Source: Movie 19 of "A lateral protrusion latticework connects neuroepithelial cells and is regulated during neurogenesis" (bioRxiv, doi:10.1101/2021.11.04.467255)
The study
The authors electroporate the neural tube of chick embryos at stage HH10-12 so that only a mosaic of cells is labelled. At HH17-18 they open the interlimb neural tube, culture it as explants and film the apical ends of the cells face-on, from the surface to about 5 µm deep. They ask what protrusions these cells make and which cytoskeletal proteins are in them.

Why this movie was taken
It is part of the cytoskeletal description, with no drug or mutant. Cells mis-express MyoX-eGFP (Myosin X, a motor protein known elsewhere as a tip-localised regulator of filopodium elongation) and pm-mKate2 (plasma membrane). Three panels show the same field: left, green, MyoX-eGFP; middle, magenta, pm-mKate2; right, merge. The colour assignment is inferred from the tags; the panels carry no names. Frames are maximum intensity projections of deconvolved stacks, 10 s apart; the printed clock runs from 00:00 to 15:00 (min:s). No scale bar is visible in the first and last frames.

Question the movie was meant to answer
Where is Myosin X in these cells over time, relative to the cell membrane and any protrusions?

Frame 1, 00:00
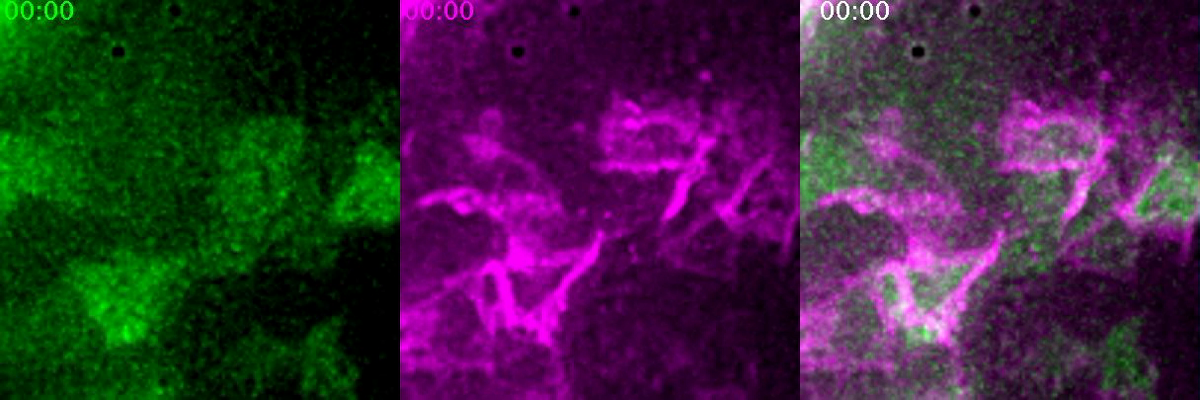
The neural tube wall is a pseudostratified epithelium: each progenitor spans it and ends in a small apical face, joined to its neighbours by actin-rich adherens junctions. Seen face-on, these end-feet normally form a mosaic that is reshaped as cells constrict, divide or leave to differentiate. Because only some cells are electroporated, their membrane can be traced across unlabelled neighbours. In other cells, Myosin X walks toward the barbed ends of bundled actin, binds membrane phosphoinositides and integrins, and gathers in bright puncta at filopodium tips. The experiment asks whether it does so here.

At the start, several labelled end-feet are outlined by pm-mKate2, strongest along cell borders and in thick, ridge-like strips, which could be folded membrane, overlapping protrusions or junctional walls seen edge-on. From one wedge-shaped end-foot, thinner membrane processes run outward, apparently over neighbouring territory. MyoX-eGFP instead fills the apical ends as a diffuse, finely grained pool, strongest within that wedge and a few other cells, and does not trace the brightest membrane strips. No clear tip puncta stand out. Most of the motor is therefore probably cytoplasmic and not engaged on actin bundles, although overexpression and projection through depth could hide a small tip-bound fraction.

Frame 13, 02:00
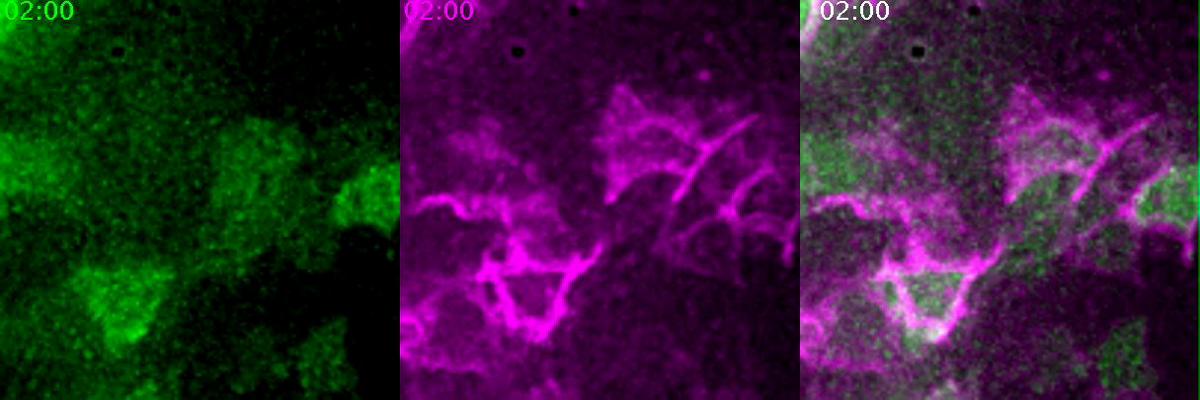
The end-feet are reshaping their surface membrane within tens of seconds, faster than a junctional mosaic would normally remodel, so some of the bright strips are probably protrusions or folds rather than fixed junctional walls. The uppermost labelled cell spreads a broad, sheet-like membrane: one corner sharpens into a peak within about 40 s, while another lengthens steadily into a point, leaving a concave edge between that point and the rest of the cell. Such an arc would fit membrane pulled taut between attached or actin-supported corners, though tension is not measured here. The thick strip beside it thins and extends outward into a straight process. The wedge-shaped cell briefly pushes a thin process from one corner, longest around 01:20, then partly withdraws it.

MyoX-eGFP hardly redistributes. It stays a diffuse pool within the wedge's outline, with no convincing puncta at the advancing corners. These extensions therefore proceed without visible tip enrichment of Myosin X; Arp2/3-driven branched actin is a plausible, untested driver.

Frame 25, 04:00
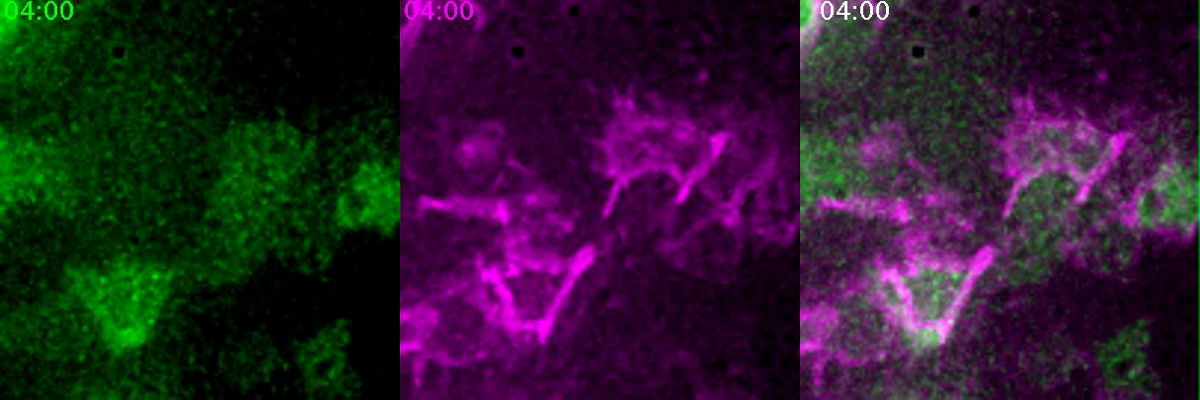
The wedge-shaped end-foot repeatedly reinforces a fine process from one corner and loses most of it again within two minutes, behaviour more like a filopodium or thin protrusion than a junction. The process does not start from nothing: a fainter membrane line already lay along this path in the first two minutes. It brightens outward at 02:20, reaches toward the labelled neighbour by 02:40–02:50, flickers, is strong again at 03:20–03:30, then falls back to a faint line. Actin-bundle growth followed by retrograde flow or disassembly would fit this, but drifting in and out of the imaged depth could also dim it. Meanwhile, the process at the wedge's opposite corner shortens into a blunt, thick end. The membrane strip beside the uppermost cell also retracts and thickens, while that cell's lower point draws out into a thin, straight extension. Each corner thus seems to switch independently between growth and withdrawal, suggesting local control.

MyoX-eGFP does not follow these changes: no punctum travels with the growing process. A brighter patch at the wedge's narrow end, around 03:20, lies away from that process and probably reflects cytoplasmic pooling or thickness. This strengthens the case that visible tip enrichment is not needed for extension, although a faint pool could be missed.

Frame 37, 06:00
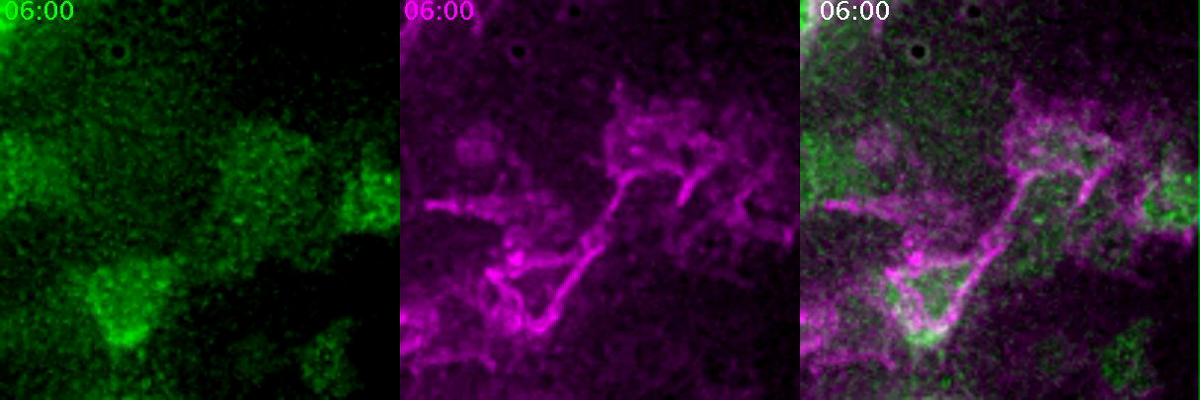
The wedge-shaped end-foot and the uppermost cell now become linked by a continuous membrane bridge. At 04:00 the upper cell's thin lower extension and the wedge's blunt corner still face each other across a gap. By about 04:40 they meet, and the connection persists to 06:00, tapering toward the upper cell. That lasting contact differs from the earlier process, which withdrew within two minutes, and suggests the tips adhere, overlap or align along a shared edge; fusion cannot be inferred. The bridge also borders an apical area filled with MyoX-eGFP, so junctional membrane coming into view is an alternative. Near the wedge's other upper corner, membrane gathers into a bright knot by 05:40, probably a fold or retracting process.

MyoX-eGFP shows no punctum at the meeting point. Its patch at the wedge's narrow end persists and strengthens, so it is more than a passing fluctuation, but it is broad and away from the bridge; cortical association or local thickness could explain it.

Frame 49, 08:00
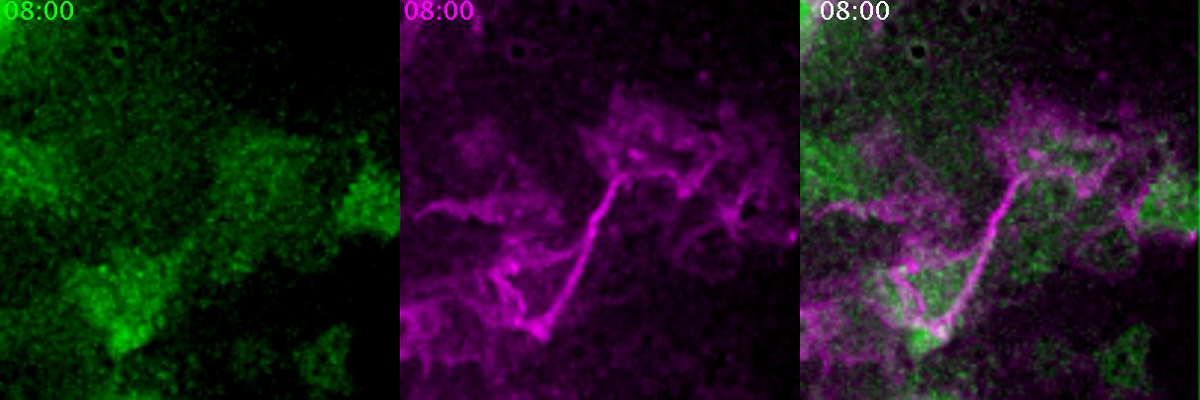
The membrane bridge between the wedge-shaped end-foot and the uppermost cell matures into one nearly even strand. At 06:00 its two halves still look slightly offset, as if lying side by side. By 06:40–07:00 they form a single straight line, which bends slightly at 07:40 but stays continuous. More than three minutes of contact favours adhesion or a shared cell border over a passing touch. A MyoX-eGFP-filled apical area lies along one side of the bridge's far half and not the other, so this half follows the edge of a labelled territory, keeping the junctional explanation open.

Meanwhile, the uppermost cell withdraws its other lower finger into a blunt corner by 07:20–08:00, while its opposite side draws out a pointed corner by 08:00. Local actin turnover probably drives both, so stabilising one contact does not freeze the rest of the cell's edge.

No MyoX-eGFP punctum marks the bridge or the new corner. The bright patch at the wedge's narrow end dims to near the level of the rest of the wedge at 07:30 but is back by 08:00, so a lasting local cause, such as thicker cytoplasm or cortical binding, remains likely. Near 07:40 the strongly labelled end-foot beyond the uppermost cell briefly shows a short, straight MyoX-eGFP strand at its edge, without a bright tip. It may be a thin process filled with the motor, but it is faint and clear in only one or two frames.

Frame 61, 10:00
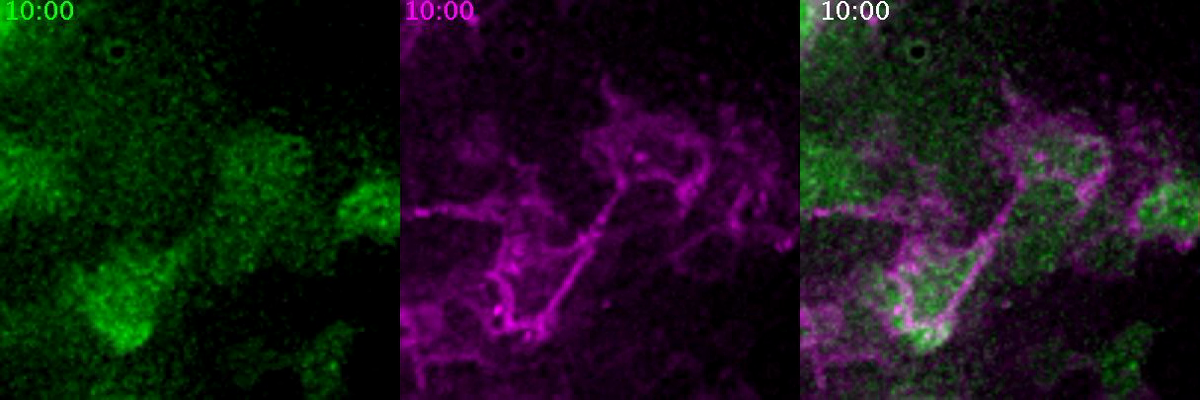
The membrane bridge thins unevenly but does not break. Its half toward the uppermost cell narrows from about 09:20 and looks beaded by 10:00, while the half along the wedge-shaped end-foot stays brighter. Because only one half changes, bleaching alone is an unlikely cause; lost overlap, less membrane or actin support, or a tilt in depth could explain it. The bridge forks at the wedge, and the two branches enclose its MyoX-eGFP pool. They are therefore probably the end-foot's own edges converging into a drawn-out corner, which favours a shared border or tapered protrusion over a free filopodium.

The uppermost cell draws out a fine spike from its outer corner, visible by 09:00 and longest near 10:00. Its lower finger sharpens again, opens into a small loop at 09:40, then becomes a curved edge, as a ruffling or folding membrane might.

MyoX-eGFP marks neither the spike tip nor the beads. It fills the wedge but stays about a quarter to a third brighter at its narrow end throughout these two minutes. The pool is therefore mainly cytoplasmic in appearance yet not uniform; thicker apical cytoplasm or some binding to the cortex there could hold the difference.

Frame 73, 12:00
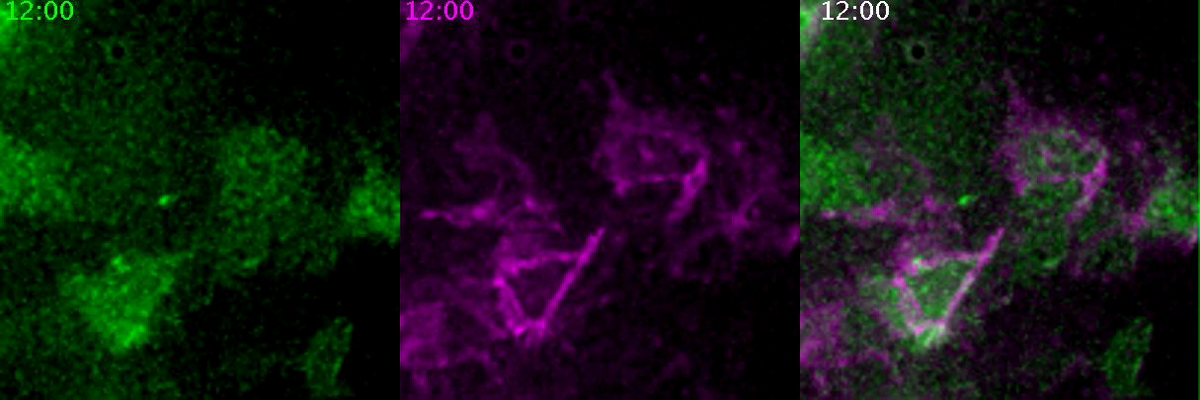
The bridge between the wedge-shaped end-foot and the uppermost cell comes apart. Its thinned half persists to 11:00 and is gone by 11:20, leaving a short stump on the wedge that forms a straight point by 12:00. The uppermost cell's facing corner blunts. Because the MyoX-eGFP-filled area beside the bridge remains, this favours two adhering protrusions over a fixed junction or fusion, though part of the strand may have left the imaged depth. The wedge meanwhile resolves into a clean triangle with a sharper upper edge, perhaps through cortical tension or loss of overlying folds.

A compact MyoX-eGFP punctum, the first convincing one, is faint at 11:30 and bright by 11:40 between the wedge and the uppermost cell. By 12:00 it has moved toward the membrane fan above the wedge. Its brightness and speed fit a Myosin X-loaded filopodium tip sweeping or retracting, but no pm-mKate2 shaft is visible beneath it, so a vesicle or fluorescent debris remains possible. It sits apart from the stump, which still lacks a clear tip punctum. A second, weaker spot brightens from 11:50 at the wedge's other upper corner, where its membrane is thick, so Myosin X may gather locally at a membrane-rich corner.

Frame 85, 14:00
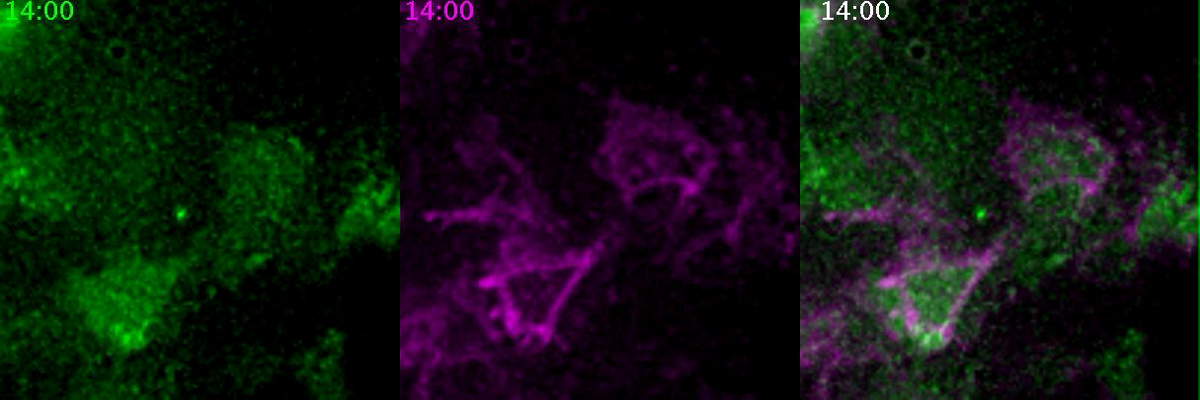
The MyoX-eGFP punctum wanders instead of tracking a growing process. It moves from near the membrane fan toward the wedge-shaped end-foot, is dim and elongated at 12:30–12:40, and sits beside the corner bearing the stump at 13:00–13:20. At 13:30 only a faint curved streak joins this corner to the gap beyond the wedge's upper edge. Nothing clear remains at 13:40, and a similar spot appears at the gap end of the streak by 13:50. The streaks could be a fast-moving particle smeared during acquisition or a thin process carrying the motor. With no pm-mKate2 shaft and no steady direction, this weakens the filopodium-tip reading. A vesicle or mobile aggregate passing in and out of depth fits at least as well, though a thin sweeping filopodium remains possible. The weaker spot at the wedge's other upper corner peaks at 12:20 and is gone by 12:40, so that local gathering is brief.

The stump itself thins and fades from its tip, as expected if its actin support is being lost, while the wedge's opposite upper corner extends a blunt process. A short spike at the narrow end, clearest at 13:40, is largely gone by 14:00. The uppermost cell withdraws its lower finger and outer spike, leaving a concave lower edge. MyoX-eGFP remains mostly diffuse, brightening again at the wedge's narrow end, so its level there fluctuates.

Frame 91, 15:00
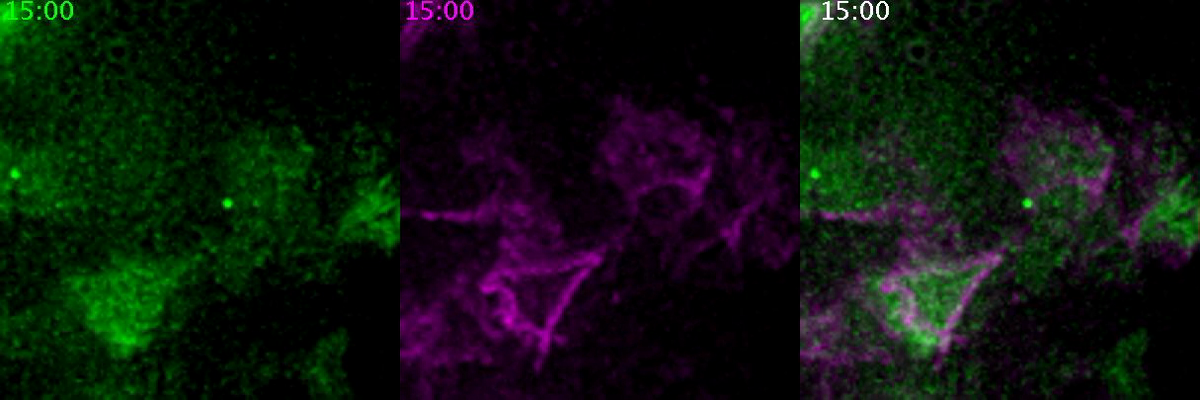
The MyoX-eGFP punctum now makes a sustained, nearly straight run. From 14:10 it advances in similar steps every 10 s from the gap beyond the wedge-shaped end-foot to the uppermost cell's concave lower edge, covering about 40% of the length of the wedge's upper edge in 50 s. This partly restores the filopodium-tip reading: Myosin X on an elongating or sweeping actin bundle could move this way. Still, no pm-mKate2 shaft trails it, so a transported vesicle or drifting particle remains possible. A second compact punctum brightens between 14:40 and 15:00 in the MyoX-eGFP-rich area far from the wedge, so such accumulations are not unique.

Meanwhile, the wedge extends a short spike from its narrow end as its blunt upper corner folds into a lobed edge, and its Myosin X patch evens out. Neither site gains a punctum. Across the movie, then, Myosin X is mostly diffuse, with a few short-lived or mobile puncta and no sustained enrichment on the membrane-rich protrusions.

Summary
Neuroepithelial progenitors meet the ventricular surface as small apical end-feet. Adherens junctions normally hold these in a mosaic, while actin turnover can reshape the membrane above or just below those junctions within seconds to minutes. Here pm-mKate2-labelled end-feet extended and withdrew sheets, spikes and strips throughout, with different corners of one cell behaving independently. The wedge-shaped end-foot reinforced a fine process along a pre-existing faint line from about 02:20 and largely lost it by 04:00. Another of its corners met the uppermost cell's extension at about 04:40. The resulting bridge straightened by 07:00, thinned from 09:20 and was gone by 11:20, probably reflecting temporary adhesion or overlap, although a shared border passing through the imaged depth remains possible. The stump then thinned while other corners kept remodelling. MyoX-eGFP stayed mainly as a diffuse apical pool, usually somewhat brighter at the wedge's narrow end. A mobile punctum was bright by 11:40, wandered, then ran almost straight from 14:10 to 15:00. A weaker spot marked one wedge corner around 11:50–12:20, and another punctum brightened late. Local actin assembly and disassembly probably drive the shape changes, but actin was not labelled.

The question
The movie answers partly. Myosin X lies mostly in a diffuse, grainy pool across the apical ends, and does not concentrate on the brightest membrane strips: compare 00:00, 04:00 and 08:00, when the bridge is strong but carries no matching MyoX-eGFP enrichment. It also forms rare, compact puncta, seen at 12:00 and 15:00. The mobile one's shape and movement fit a filopodium tip, but no pm-mKate2 shaft joins it to a cell, so a vesicle or aggregate cannot be excluded. A diffuse pool is expected if most of the motor is inactive: purified full-length Myosin X is a folded, inhibited monomer until PI(3,4,5)P3 activates it [PMC5346999]. Myosin X is thus not visibly concentrated at most protrusion tips, but weak tip pools could be hidden by overexpression, projection and weak membrane signal in thin processes.

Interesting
1. The wedge's MyoX-eGFP-filled area keeps roughly the same outline from 00:00 to 15:00 while its membrane strips reorganise, and the two do not coincide exactly. Many strips may therefore be protrusions or folds around a fairly stable apical domain; the study's own depth series shows such protrusions leaving end-foot corners just beneath the N-cadherin junctions. Confidence is moderate, since a depth or channel offset could contribute. Filming a ZO-1 reporter with a membrane marker in resolved z-stacks would test this.

2. The bridge lasts over six minutes, then thins mainly in its half toward the uppermost cell. Protrusions may adhere briefly, perhaps letting non-adjacent end-feet signal. The study's two-colour films show separate end-feet's protrusions meeting tip to tip, and mouse spinal progenitor protrusions live a median of 4 min and can reach beyond neighbours [PMC11789279]. Contact is moderately likely; signalling is speculative. Differently coloured neighbours here, an N-cadherin reporter and calcium imaging could distinguish adhesion, overlap and signalling.

3. Convincing puncta appear only late, and one moves straight after wandering. They could mark filopodia too thin for pm-mKate2 to reveal, or vesicles, or aggregates from prolonged imaging. Confidence in any one is low. An F-actin reporter, motor-dead Myosin X, and lower expression and light dose would help separate these.

